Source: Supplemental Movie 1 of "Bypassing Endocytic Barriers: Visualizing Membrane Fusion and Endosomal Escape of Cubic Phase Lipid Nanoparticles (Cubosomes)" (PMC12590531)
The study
The authors use fluorescence and electron microscopy to examine how cubosomes, about 200-250 nm lipid particles with a cubic internal structure, interact with cultured Chinese hamster ovary (CHO) cells.

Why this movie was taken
It is the live-imaging part of a FRET experiment. Cubosomes carry two lipid dyes, NBD-PE (green) and L-Rhod-PE (red); the cells themselves carry no label. Only NBD-PE is deliberately excited and both emissions are collected. When the dyes are within about 1-10 nm, as in an intact particle, energy passes to L-Rhod-PE and emission is mainly red; when they move apart, green NBD-PE emission rises. Single-panel overlay; yellow means both signals. Cubosomes (25 µg/mL stock, added to an equal volume of medium) are in serum-free medium at 37 °C, 100x confocal. The movie covers 2 h in 25 frames, so probably one frame every 5 min; whether the first frame precedes cubosome addition is unsure. No clock or scale bar is shown.

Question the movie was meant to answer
How do the red and green signals change over time, where do they appear relative to the cells, and does the appearance of the cells change?

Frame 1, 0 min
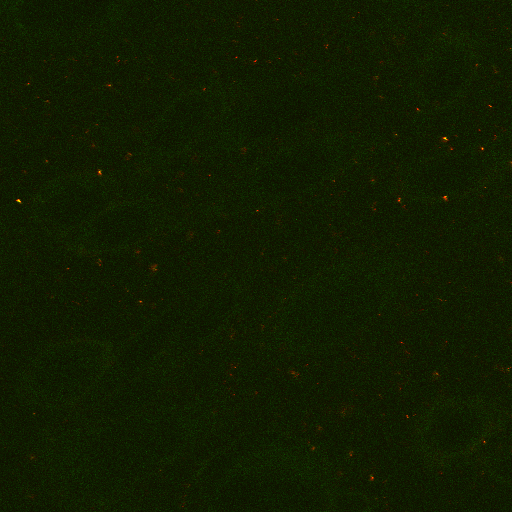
Two lipid systems are meeting here: the membranes of unlabelled, flattened CHO cells and cubosomes, particles of about 200-250 nm whose lipid bilayer is folded into a continuous cubic lattice threaded by water channels. CHO cells constantly turn over their plasma membrane by endocytosis and recycling, so they could swallow cubosomes whole. Alternatively, cubosome lipid could fuse with or leak into the cell membrane. FRET helps separate these routes: an intact particle, even inside an endosome, should keep NBD-PE close to L-Rhod-PE and emit mainly from L-Rhod-PE, whereas lipid mixing dilutes the dyes and restores NBD-PE emission.

At this point the cubosomes appear largely intact and the cells carry little if any of their lipid. Particles are already present as sparse puncta, most dominated by L-Rhod-PE emission, so energy transfer is working. A few brighter puncta emit from both dyes, perhaps clusters or particles with incomplete transfer. Smeared puncta are probably still drifting in the medium, and no puncta clearly trace a cell edge. The cells are barely visible, as faint outlines and dim zones around darker ovals that are probably nuclei. That weak signal in the NBD-PE channel could be autofluorescence or the first transferred lipid; one frame cannot tell.

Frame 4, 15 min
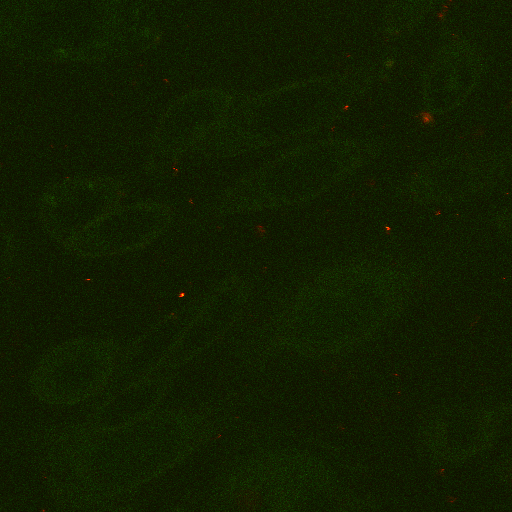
The cells probably now hold a little NBD-PE in their own membranes, while the cubosomes around them still look intact. Rims and elongated borders have become easier to follow across several cells, with a faint haze inside some, while the cell-free background stays level. Only a trace of L-Rhod-PE-range signal follows, about a fifth as strong, which spectral overlap could supply. That is what early lipid transfer would give if NBD-PE were diluted away from its partner. However, the border between the two touching ovals was sharpest at 5 min and then softened, so focus contributes, and autofluorescence remains possible. Two small spots in one of these ovals hold their place from 10 to 15 min, perhaps endosomes or lysosomes.

Most puncta still emit mainly from L-Rhod-PE and change position between frames, so energy transfer persists in drifting particles. One dim dual-emission cluster behaves differently: it appears at a cell tip by 5 min and stays there, so it has probably attached. Larger clusters appear around 10 min, and by 15 min less than half as many particles remain in this plane as at 5 min. Clustering, settling elsewhere or fusion with cells could each remove them; no fusion event is visible.

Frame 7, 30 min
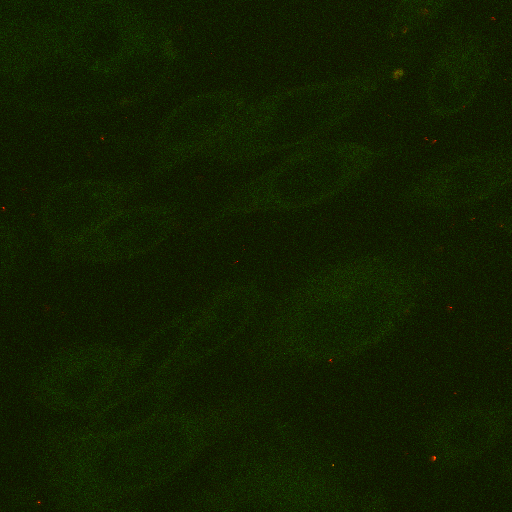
The CHO cells probably continue to gain dispersed NBD-PE, while free cubosomes keep their dyes close together. The NBD-PE-range signal fills tapered cell bodies more clearly, and in the central spindle-shaped cell it has risen by about half since 15 min. The cells' L-Rhod-PE-range signal stays much weaker, about 0.3 of the NBD-PE-range value and similar from cell to cell, so it may be mostly spectral overlap. In the spindle-shaped cell the signal surrounds a dark oval and extends beyond it into the cytoplasm. That oval is probably the nucleus, so some rims I assigned to the cell's outer membrane may instead be nuclear envelope and nearby ER, although the border shared by the two touching ovals must be plasma membrane. Lipid spreading to internal membranes would fit. Focus could contribute, but a gain across many cells over a level background favours loading over fixed flavin autofluorescence.

The dual-emission cluster near a cell tip persists, shifting slowly in step with neighbouring cells, and its L-Rhod-PE signal strengthens. It is probably attached or internalised, gathering more particles or coming into focus; its mixed emission suggests incomplete energy transfer. Most other puncta still change position between frames and remain L-Rhod-PE-dominated, as expected for intact, drifting particles. Cell shapes are essentially unchanged.

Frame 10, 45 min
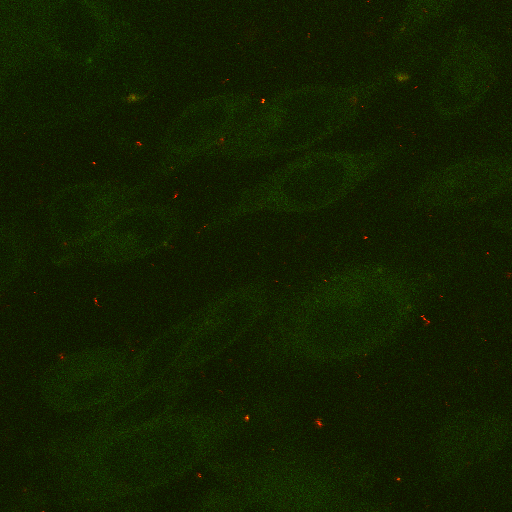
The CHO cells keep accumulating NBD-PE-range signal, now more clearly in the cytoplasm. In the central spindle-shaped cell it surrounds a dark nucleus and runs into both tapered ends, a pattern that supports the nuclear-envelope and ER reading over a pure plasma-membrane rim. By 45 min the touching ovals also begin to show a denser haze beside the nucleus, probably an endosomal, recycling or Golgi region. L-Rhod-PE-range signal follows at a steady third or so of the NBD-PE-range value. If transferred lipid is the source, NBD-PE is probably spreading through internal membranes at a density too low for much FRET, though directly excited NBD-PE would outshine unsensitised L-Rhod-PE anyway.

A second dual-emission cluster, barely visible at 30 min, brightens on the margin of the upper-left cell. It stays on that margin as the margin shifts, so it is probably attached there, like the cluster at the cell tip. Small NBD-PE-rich spots also persist or reappear at the margins of a few cells. These may be attached or endocytosed particles losing FRET, or autofluorescent lysosomes.

More L-Rhod-PE-dominated puncta cross this plane, some in short chains, but most change position between frames. Free cubosomes therefore remain largely intact, and the cells keep their overall form.

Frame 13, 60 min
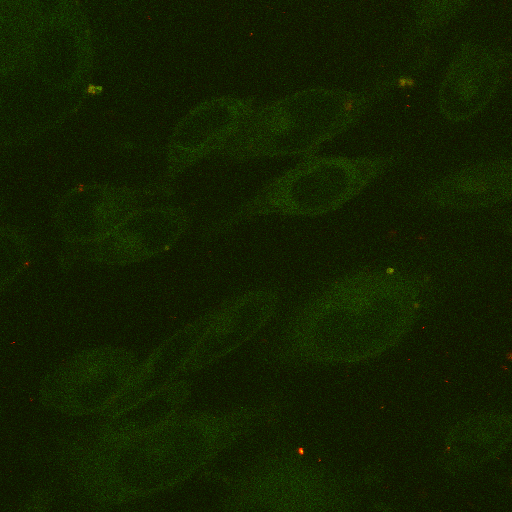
Cell-associated cubosomes are gathering on cell margins, but they show no common loss of FRET. The upper-left cluster stays on the margin of its cell and moves back with it as that margin retracts. An NBD-PE-dominated part resolves beside a part emitting from both dyes, yet the cluster's overall dye balance changes little while it brightens. Two joined clusters in different states, or more particles arriving, could explain this; local lipid dispersal could separate the dyes in one part only.

A spot at the upper edge of the large oval cell follows that cell and brightens sharply by 60 min in both dyes, with its L-Rhod-PE share rising. A stable companion at the far margin of the lower touching oval also becomes richer in L-Rhod-PE. Their persistence favours attachment over drift, and joining by intact cubosomes would raise the acceptor signal.

The spindle-shaped cell gains more perinuclear NBD-PE-range signal, supporting spread into internal membranes, although sharper focus probably contributes. The touching ovals now hold distinct patches beside their nuclei, so one internal compartment is becoming richer than the rest of the cytoplasm. Free puncta remain L-Rhod-PE-dominated; their lower number at 60 min could be sampling. Cells show no blebbing or rounding.

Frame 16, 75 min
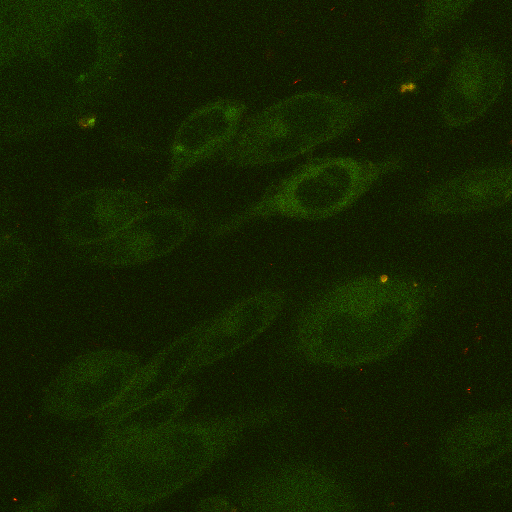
The CHO cells are concentrating NBD-PE-range signal in particular internal compartments. In the small upper oval cell, two patches at opposite ends of the nucleus strengthen from 65 min and stay put, joining the patches already beside the nuclei of the touching ovals. They are probably Golgi, recycling compartment or endosomes receiving transferred lipid, though focus contributes. L-Rhod-PE-range signal remains near 0.35-0.4 of the NBD-PE-range value in all these cells, so the patches hold no dense mixture of both dyes that would transfer energy, but unsensitised L-Rhod-PE could still be present unseen. Perinuclear signal in the spindle-shaped cell rises by more than half between 60 and 75 min, faster than in the cell above it, so this cell is being loaded while its shape is still normal.

The spot on the large oval cell shifts steadily toward L-Rhod-PE emission. Newly joining intact cubosomes could do this. The cell-tip cluster brightens in both dyes without a clear change in balance, also consistent with added particles. The spot on the lower touching oval fades at 70 min and is lost by 75 min, having detached or left the plane.

The upper-left cluster keeps its NBD-PE-dominated part and remains near its cell's margin, with no sign of inward transport. Cells keep their shape.

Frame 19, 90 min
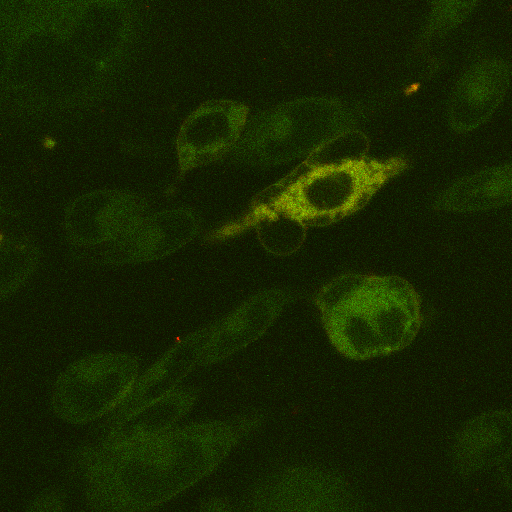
Two CHO cells abruptly lose their normal architecture, while most neighbours keep theirs. The spindle-shaped cell brightens around its nucleus at 80 min, when a faint L-Rhod-PE-containing rim already stands off the cell body. It bulges out thin-walled blebs by 85 min, then fills with strong NBD-PE and L-Rhod-PE signal by 90 min as one bleb swells into a near-sphere. Its L-Rhod-PE share of emission roughly doubles between 75 and 90 min. The dark bleb interiors suggest plasma membrane lifting off the cortex and filling with fluid. Both dyes now label the bleb walls and internal membranes, so lipid is probably arriving densely enough for partial FRET, unlike the sparse NBD-PE-range signal before.

The large oval cell loses its attached spots between 80 and 85 min as it contracts, while its dye balance stays normal. By 90 min its cytoplasm is brighter and L-Rhod-PE is richest at its rim, as expected if new lipid enters through the plasma membrane before reaching the interior. Fusion of those spots could supply the rim, but detachment is possible. A similar rim appears on the small upper cell, whose bright patches spread out.

Swelling and sudden internal staining suggest membrane failure, though no viability dye confirms death. The upper-left cluster has now parted from its cell's margin, so it was not taken up.

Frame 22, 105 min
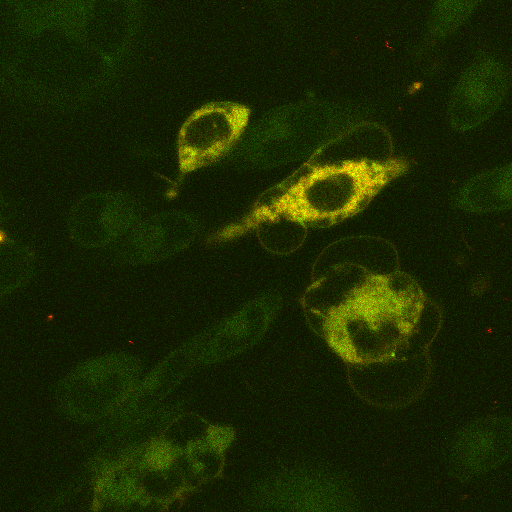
The CHO cells are now failing one after another, and the order of events is becoming consistent. The large oval cell sends out several fluid-filled blebs by 95 min, which then enlarge, while its cytoplasm gains L-Rhod-PE signal through 105 min. The large lower-left cell repeats the opening steps: it begins to draw in its margins by 95 min, is clearly contracted and brighter in the NBD-PE range at 100 min with its dye balance unchanged, and is blebbed with patchy dual emission by 105 min. Contraction probably concentrates what the cell already holds, whereas L-Rhod-PE arrives afterwards. A failing plasma membrane would give cubosome lipid access to internal membranes in that order, though earlier lipid loading could have caused the failure.

The small upper cell fills with both dyes without large blebs, showing only a small knob at its tapered tip, so extensive blebbing is not required. In the oval cell, NBD-PE-range signal dips at 95 min as L-Rhod-PE rises. Renewed FRET could explain this, but so could leakage of soluble autofluorescence or spreading of the cell.

The spindle-shaped cell shifts further toward L-Rhod-PE, as expected if acceptor density rises. Several other neighbours have stopped gaining NBD-PE-range signal and remain unblebbed, and free puncta remain mostly L-Rhod-PE-dominated.

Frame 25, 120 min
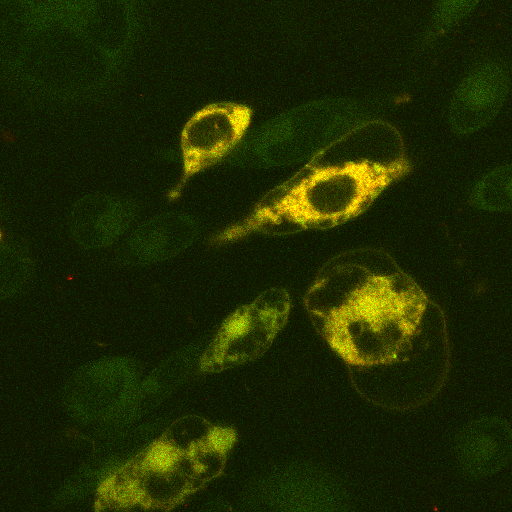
A fifth CHO cell now fails, and its structure again breaks down before dense lipid staining appears. The elongated cell looks ordinary at 105 min. By 110 min it has clear, rounded spaces and a thin rim while still dim, although its L-Rhod-PE share has already begun to rise, and by 120 min it is shrunken, with bright internal patches rich in NBD-PE. This order supports membrane failure opening internal membranes to cubosome lipid, although the initial injury remains unseen.

The cells that failed earlier keep moving toward L-Rhod-PE emission, most clearly the large oval and lower-left cells. Their NBD-PE emission also rises, so the shift is not simply NBD-PE bleaching or lost autofluorescence. Lipid is probably still arriving, crowding the dyes enough to restore FRET. Mixed emission therefore need not mean intact cubosomes inside. Nuclei stay mostly dark, as expected for membrane-bound dyes.

The blebs remodel: the spindle-shaped cell's lower bleb flattens by 110 min while its upper one stays inflated, and two on the oval cell seem to merge by 110 min. Passive membrane relaxation seems likelier than recovery, since internal staining persists. Other cells remain dim and unblebbed, so susceptibility or exposure varies. They are not all unchanged: the two touching ovals draw apart and lose their shared border by 120 min, perhaps an early loss of adhesion. The few free puncta remain mainly L-Rhod-PE-dominated.

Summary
Cubosomes carry NBD-PE and L-Rhod-PE close together, so intact particles emit mainly from L-Rhod-PE; lipid that disperses into cell membranes should restore NBD-PE emission. From 0 min, most free particles were L-Rhod-PE-dominated, and those that remained visible stayed so. Through 75 min, the CHO cells gained NBD-PE-range signal severalfold while the cell-free background stayed level and the cells kept their overall form. It lay at borders, then in the cytoplasm around nuclei and, from about 45 min, in patches beside some nuclei. This is probably sparse transferred lipid in internal membranes, since fixed autofluorescence would not rise this way, though no control excludes it. A weaker L-Rhod-PE-range signal followed at roughly a third of the NBD-PE-range value, little enough for spectral overlap. A few dual-emission clusters sat on cell margins, without clear evidence of uptake.

Between 80 and 95 min, the spindle-shaped and large oval cells lost their normal architecture. The small upper cell gained both dyes from 90 min without large blebs, the lower-left cell failed at 95-105 min and the elongated cell at 110-120 min. L-Rhod-PE was at first richest at the rim in the oval and small upper cells. Dense staining then filled the cytoplasm of all five, largely sparing the nuclei, and shifted toward L-Rhod-PE emission. The likely mechanism is membrane failure that opens internal membranes to cubosome lipid. Many neighbours remained dim and unblebbed.

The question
The movie answers this partly. Where and when the signals and cell shapes change is clear. Emission around the cells is L-Rhod-PE-dominated in drifting puncta (0-30 min); emission in the cells is weak and mostly NBD-PE-range through 75 min, then strong and mixed in five cells (90-120 min). Blebbing, swelling or contraction accompanies most of these changes (90 and 120 min). The overall trend is therefore not simply from L-Rhod-PE to NBD-PE.

The molecular route stays unresolved. Strong NBD-PE emission in cell membranes supports lipid dispersal, and in other cell types single cubosomes have been seen to land at the cell surface and fade into it [PMC6776645], but no single fusion or endocytic event is visible here. Without a viability dye or a cubosome-free control, neither death nor its cause is established; illumination and serum-free medium could contribute.

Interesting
1. *Structure fails before dense dual staining.* The oval and lower-left cells contracted while their dye balance was still normal, and gained L-Rhod-PE afterwards; the elongated cell changed structure while still dim. This suggests that permeabilisation admits lipid. The spindle-shaped cell is a partial exception: its NBD-PE-range signal climbed faster than its neighbour's from 60 to 80 min, before clear blebs at 85 min, so sparse loading may help cause failure. I am moderately confident, given the 5-min sampling. Test: faster imaging with propidium iodide and a calcium reporter, plus cubosome-free and low-light controls.

2. *Failed cells shift toward L-Rhod-PE.* Continued lipid arrival could crowd the dyes and restore FRET, so mixed emission need not mean intact particles. The shift is clear, and NBD-PE emission rises with it, so bleaching alone cannot explain it. Direct excitation of accumulating L-Rhod-PE could contribute. Test: donor lifetime imaging, acceptor photobleaching and single-dye cubosomes.

3. *Neighbours differ sharply in fate.* At 120 min, dim, unblebbed cells lie beside failed ones, and in several of them the NBD-PE-range signal had levelled off by about 85 min. Particle contact, membrane composition, repair capacity or cell-cycle stage could set a threshold. The difference is certain within 2 h; its cause is a guess, and delay may explain it, since two touching neighbours were already drawing apart. Test: longer tracking of particle contacts with cell-cycle reporters, or altered cholesterol and repair.

